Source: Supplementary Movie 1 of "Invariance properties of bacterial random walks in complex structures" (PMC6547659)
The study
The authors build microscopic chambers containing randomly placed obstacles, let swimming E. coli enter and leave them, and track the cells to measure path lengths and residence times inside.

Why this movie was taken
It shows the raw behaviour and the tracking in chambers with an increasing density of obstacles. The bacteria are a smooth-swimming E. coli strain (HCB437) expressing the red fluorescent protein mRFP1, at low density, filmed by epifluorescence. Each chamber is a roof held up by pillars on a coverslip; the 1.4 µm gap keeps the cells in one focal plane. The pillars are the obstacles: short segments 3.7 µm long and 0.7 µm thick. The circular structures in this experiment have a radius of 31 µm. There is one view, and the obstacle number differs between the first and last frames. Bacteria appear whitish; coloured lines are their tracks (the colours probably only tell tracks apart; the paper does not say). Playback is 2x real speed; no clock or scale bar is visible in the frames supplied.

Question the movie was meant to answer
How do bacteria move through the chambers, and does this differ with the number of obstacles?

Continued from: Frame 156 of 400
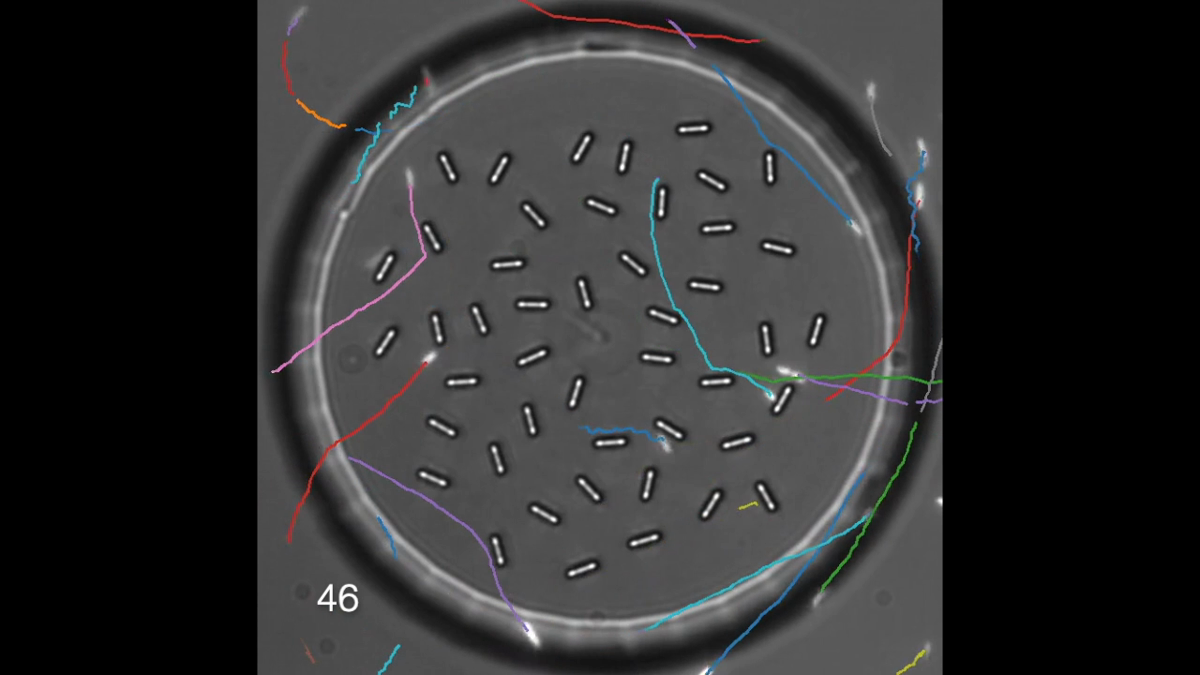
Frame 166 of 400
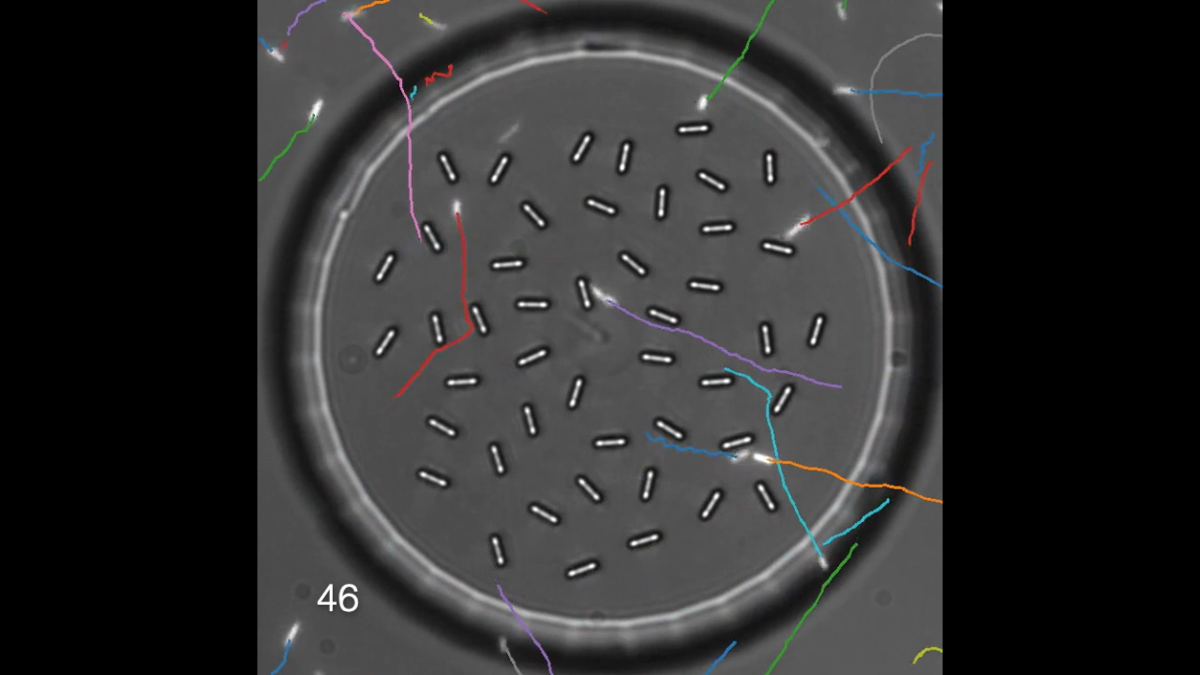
A pillar has now briefly held an E. coli cell. The second top entrant reached the slanted right-hand pillar, barely advanced for about two frames while the cell approaching from the right swam on, then slid off its lower end and ran to the lower-right rim. Its bundle probably kept pushing the body against the wall until it rotated enough to slide free. Contacts can therefore add waiting time as well as bends, which qualifies my earlier view that pillars only steer.

A sharp turn can also cost time without a halt: the lower-left entrant swung upward along a pillar's left face at about half its speed for two frames, then regained it. The newcomer from the right glanced past one pillar and has reached another near the centre, mostly holding its heading.

The slow cell has left its pillar for the next, still covering only about two-fifths of that newcomer's distance. It now meets an incoming cell head-on, outcome not yet visible. The cell deflected outward earlier has left at the upper left.

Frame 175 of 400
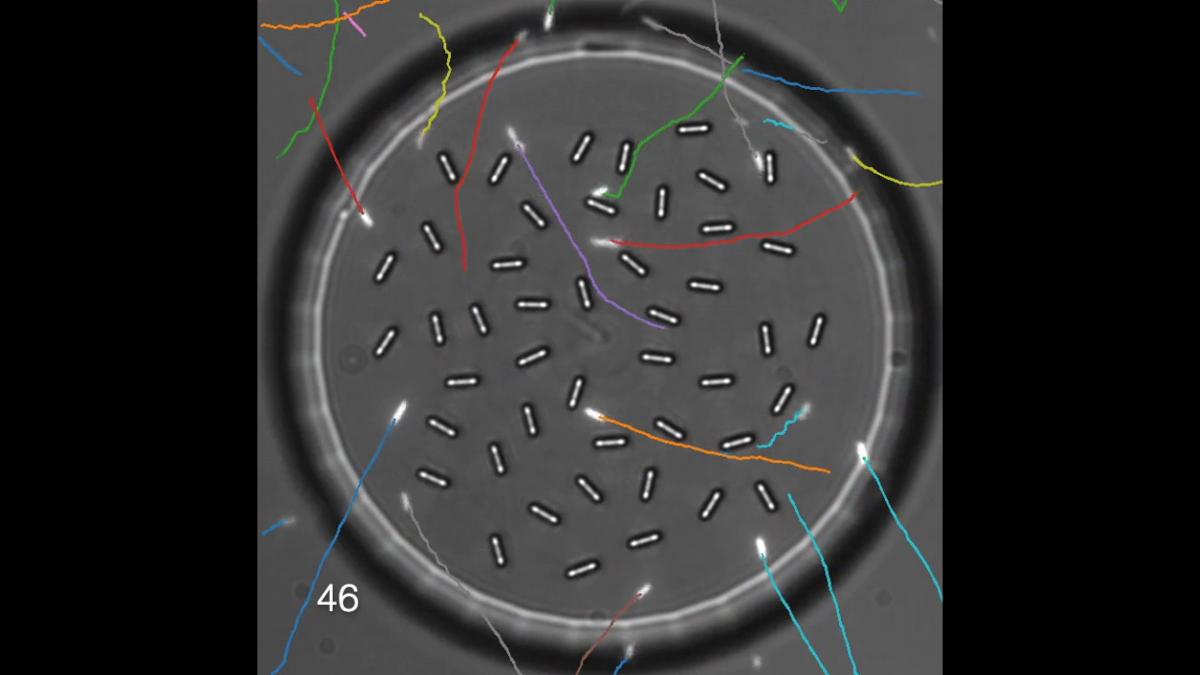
The meeting in the lower right did not stop either E. coli: the fast cell continued inward and the slow, wiggling one came out past the pillar's far end, so its new label is probably a tracking break. The slow cell then swung upward to the slanted pillar, either turned by the pillar end or nudged in the encounter. It covered just under half its partner's distance, in line with weak propulsion.

Angle of approach still seems to matter. The newcomer from the right hit a pillar near the centre obliquely, rotated steeply upward along its face and sped on without visible delay. Another right-side entrant came in at a shallow angle, realigned slightly with its first pillar, and ran almost straight between others.

A top entrant slid down one pillar into the face of a second and turned sharply, advancing about half as far as the unobstructed swimmers over the last two frames. Close successive contacts may thus cost speed as well as direction. The lower-left entrant threaded a gap and left at the top.

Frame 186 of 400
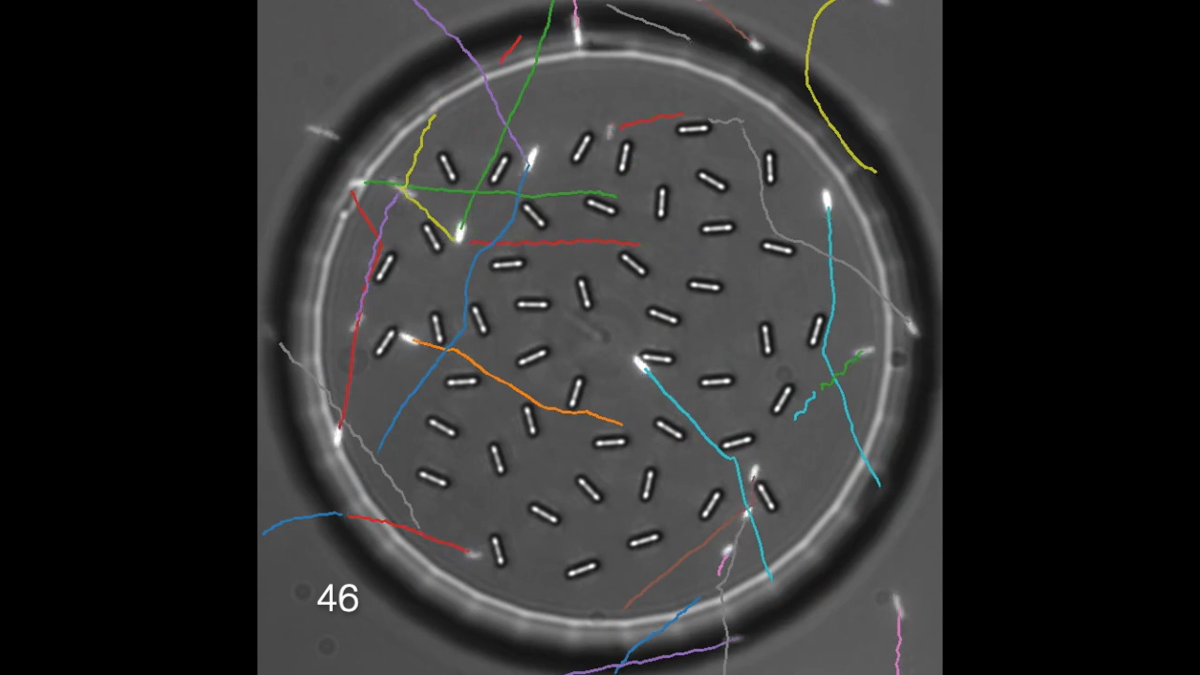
A pillar again briefly holds an E. coli cell: the bright lower-right entrant met a face steeply, barely advanced for about two frames, then turned left, slid off and ran at full speed to another pillar. Its bundle probably kept pushing until the body rotated free, so waiting at contacts looks like a recurring cost.

Oblique hits cost less. Near the upper right, one cell was turned along a face and out at the rim; on the left, two cells in succession were turned down past the same pillar, so layout again channels routes. The top entrant regained full speed and ran almost straight to the left rim, so its slowing was temporary.

Cells may also scatter each other. A bright cell swimming up bent rightward on meeting a leftward one, with no pillar at that bend; its partner turned up-left, but beside a pillar, so either contact could explain that.

The slow cell crossed a fast swimmer's path and nears the right rim, covering about a third of its distance.

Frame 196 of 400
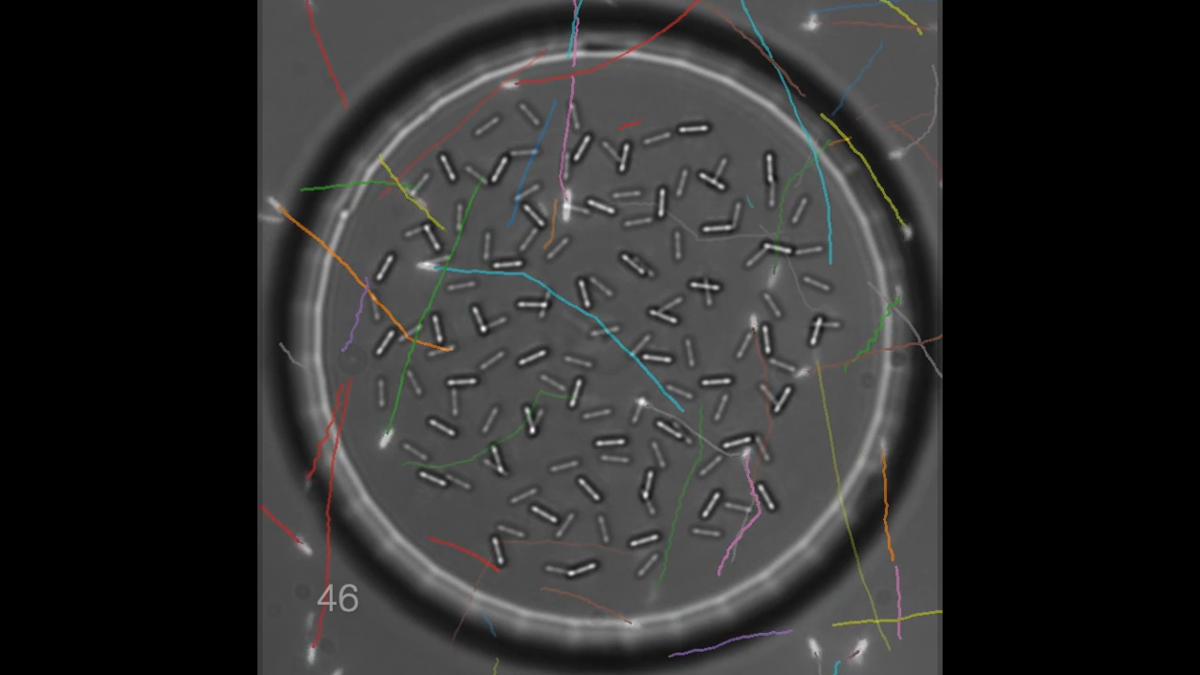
The same obstacles are sending successive E. coli down shared routes before this 46-pillar recording fades out. At the lower right, a cell met the pillar that had held the bright entrant, advanced little for about two frames, then left along nearly the same heading; a third is now arriving there. Another passed that pillar's end and continued upward, so a small difference in approach probably decides between detention and free passage.

The bright entrant itself crossed the middle, aligned with the underside of a left-hand pillar and ran on without visible delay. A top entrant crossed the left side almost straight through gaps.

Near the top rim, two cells met head-on and apparently both continued, so not every encounter scatters cells. The slow, wiggling cell is finally crossing the right rim, having covered about a quarter to a third of the bright cell's distance.

The faint additional pillars and tracks belong to a denser chamber fading in; apparent contacts between the two recordings are not real.

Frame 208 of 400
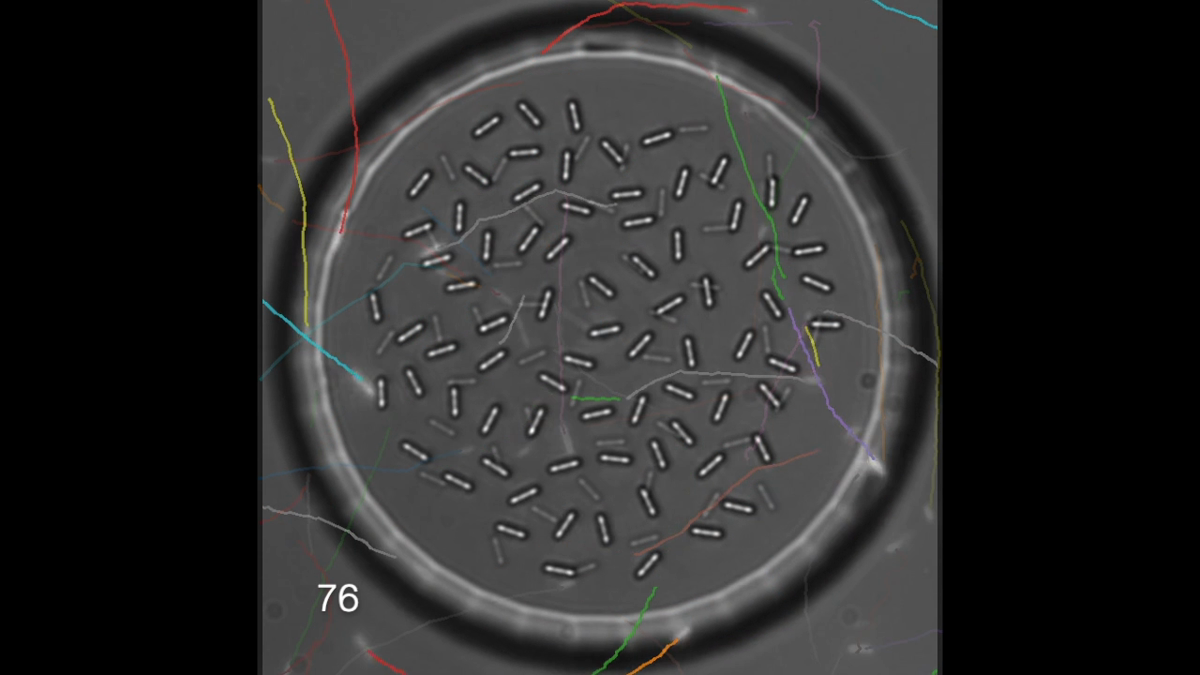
The 46-pillar recording ends with deflection, free passage and one more short hold. The third cell to reach the lower-right pillar stayed against its face for two to three frames, then slipped off the opposite end from the two before it and continued upward, so the angle of contact probably decides which way a body rotates free. The bright entrant veered down-left beside its last left-hand pillar and crossed the left rim, while the cell from the top found an almost straight route into the lower half.

The incoming recording has 76 pillars, so the E. coli meet obstacles at shorter intervals, yet their flagellar bundles still carry them through. One cell, already turned sharply between two pillars left of centre, ran right, bent at a pillar's lower end and has nearly reached the right margin; its label change midway is probably a tracking break. On the right, two cells met head-on beside a pillar, exchanged or lost labels, and apparently both continued, one leaving at the lower right, the other reaching the upper rim.

At the left, one cell follows the rim, supporting edge guidance, and another has just reached its first pillar. Overlay limits comparison of residence times.

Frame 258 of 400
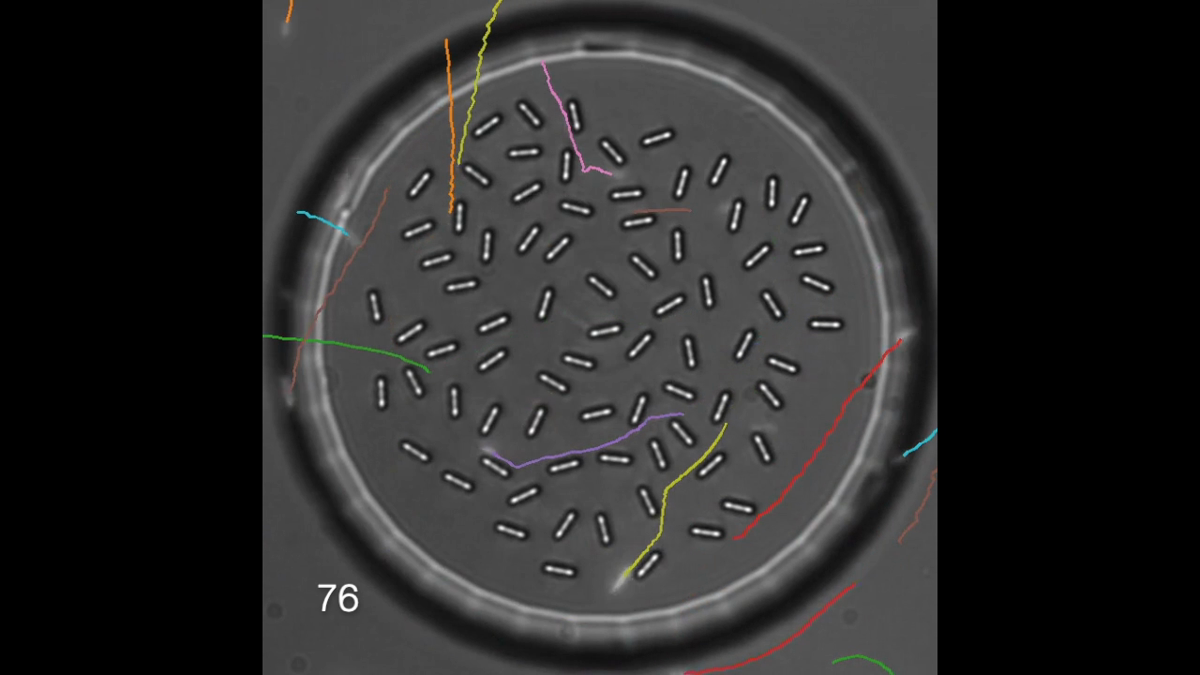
With all 76 pillars in focus, the chamber still exchanges its E. coli quickly: the cells inside at the last note have gone, and none of those I can follow is held for long. The best example entered at the lower right, bent beside three pillars in turn, and still crossed to the left rim. For a cell whose bundle keeps pushing, frequent small realignments lengthen the path without necessarily reversing it.

Two cells entered almost together from the right and threaded the same gaps, but one was turned down past a pillar to the bottom rim while the other ran far to the left. Small differences in contact probably separate neighbours' routes.

Many visits stay in the pillar-free margin. Several cells crossed it as short chords, and the left-hand cell at its first pillar was turned down and straight out, so outer pillars can shorten visits. At the top, a dim entrant turned sharply at a pillar end and advanced less than the fast cells, through contact or weak propulsion.

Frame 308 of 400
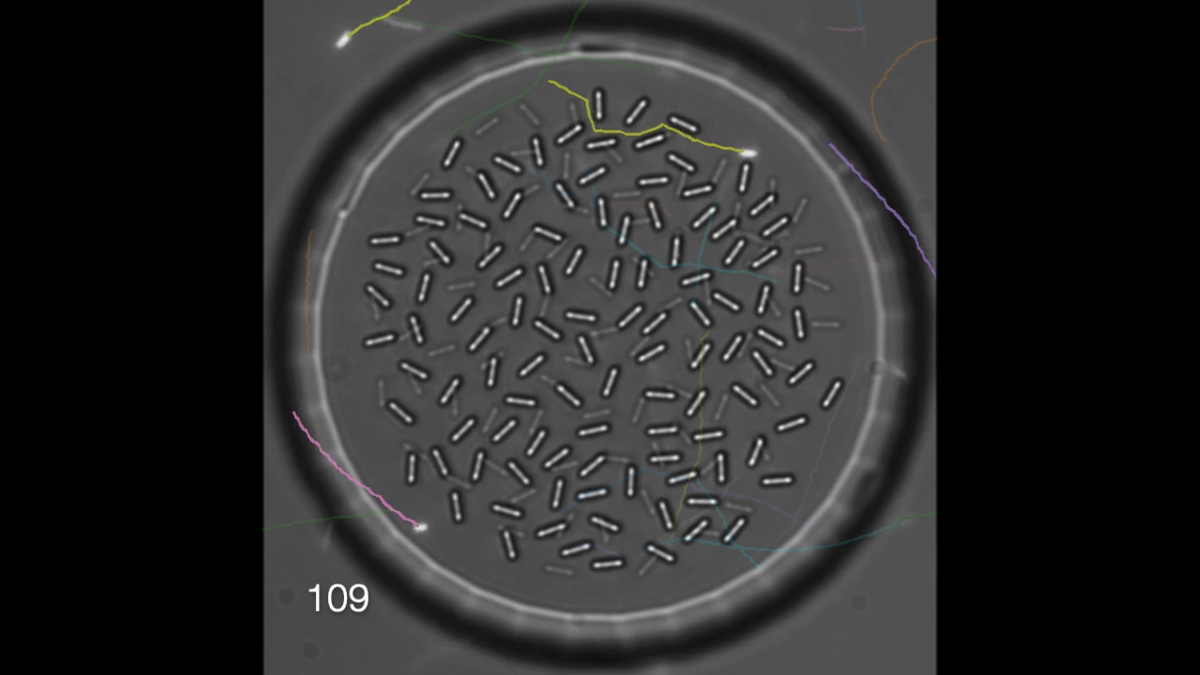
An E. coli cell has stayed held for a long time for the first time. The dim top entrant swam on briefly after its sharp turn, came to rest against the next pillar's upper face and moved less than a cell length over more than 30 frames, until the recording faded out. Its track vanished because it stopped being followed, not because it left. Adhesion, a failed bundle or wedging between neighbouring pillars could each explain it; the movie reports none of these.

Most other cells among the 76 pillars were turned without long delay. A bright upper-left entrant bent at successive pillars, ran down through the middle, then turned sharply at a lower-left pillar and swam out on the left. Other cells had converged there, so either the wall or a collision could explain that turn. Another entrant slid past two nearly aligned pillars, which acted like a short guiding wall.

One swimmer traced about 60° of the upper-left rim, curving with it, clear support for edge guidance; several others stayed in the margin.

The next recording, with 109 pillars, is now nearly clear. Its bright top entrant was turned down along one pillar, then sideways past two more, staying near the periphery without visible arrest.

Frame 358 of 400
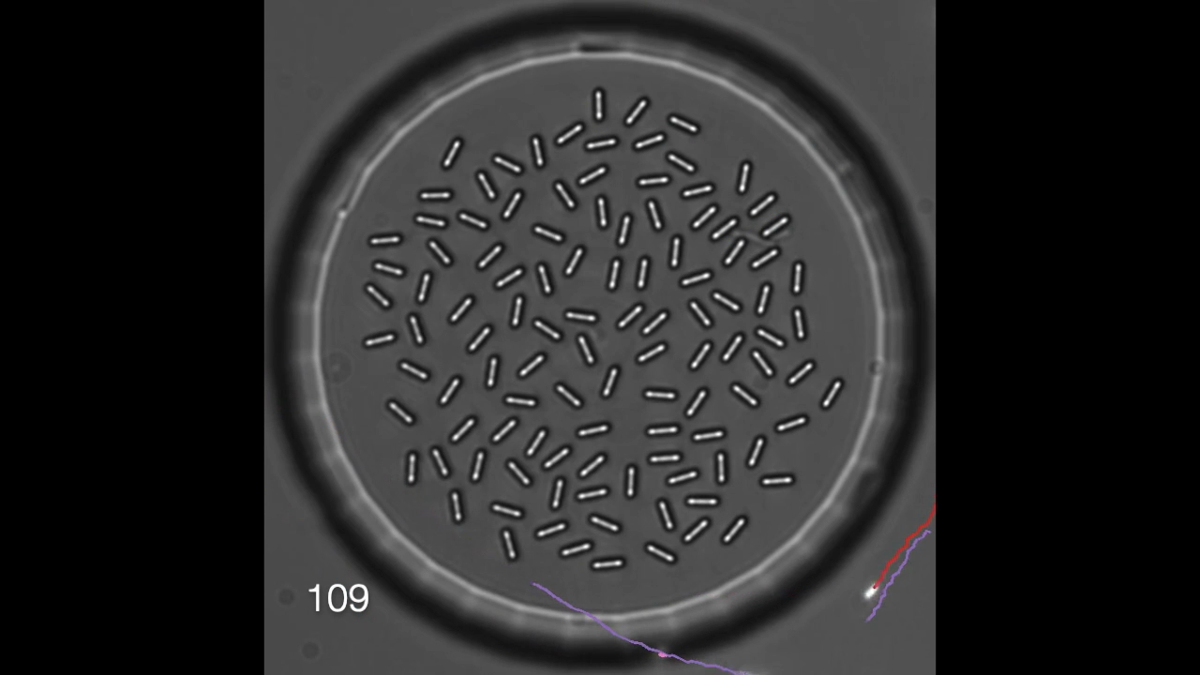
With 109 pillars, the bright E. coli visits stay at the chamber's periphery and end quickly, but a dim cell shows that the pillar field is passable. It entered at the right rim, swam untracked through the lower-right pillars, swung gradually downward and left across the bottom rim about 30 frames later without a halt. It advanced about two-thirds as fast as the lower-left entrant, through weak propulsion or contacts with pillars.

The bright top entrant, freed of further turns, ran almost straight out across the right rim. The lower-left entrant swam through the pillar-free margin, bending gently near the lowest left-hand pillar, and left at the lower right without slowing. A brighter newcomer took nearly the same route, skirted that pillar, turned slightly shallower and crossed the bottom rim. Its label changed repeatedly while it moved smoothly, so unjoined track fragments would understate its path length and residence time; dim cells that are never labelled would be missed altogether.

Both margin cells entered obliquely, and smooth swimmers rarely reorient unaided, so their chords may reflect entry angle more than exclusion by the pillars. No clear cell now remains inside; a faint mark among the right-hand pillars never moves and is probably not a swimmer.

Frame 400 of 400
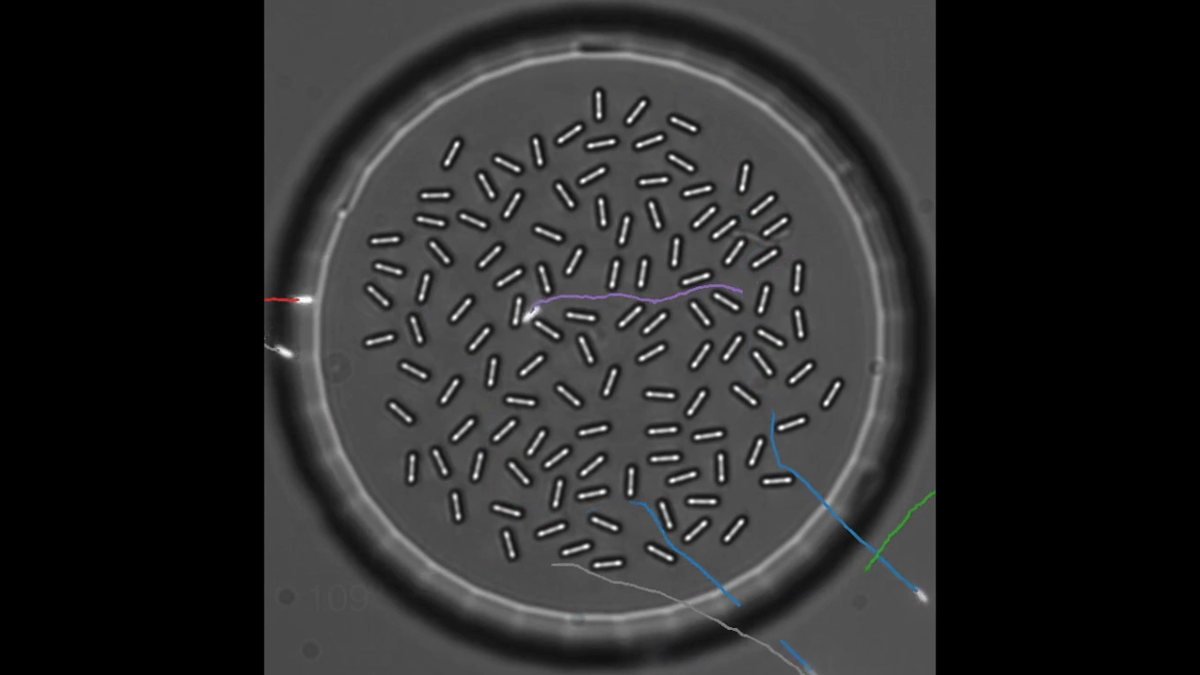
Even among 109 pillars, E. coli can cross the interior. A dim cell from the upper left bent at successive pillars, was turned sideways near the bottom, then sharply down, and left at the lower right. The top entrant was deflected down the right side and also got out. Another crossed from the upper right past the centre and is still inside, now turning beside a pillar.

None stayed held, but obstacles cost progress. The top entrant almost halted for about two frames where it ran head-on into a pillar between close neighbours, then rotated and slid away, probably because its bundle kept pushing. Overall it advanced about a third less per interval among pillars than after its last deflection, whereas two cells in the margin kept covering long chords. The added bends account for part of this; brief drag or pushing against walls probably adds the rest.

Two newcomers are arriving at the left rim. Density thus seems to shift the balance toward bent, slower passage, with no capture seen at this density, though these few visits cannot give mean residence times.

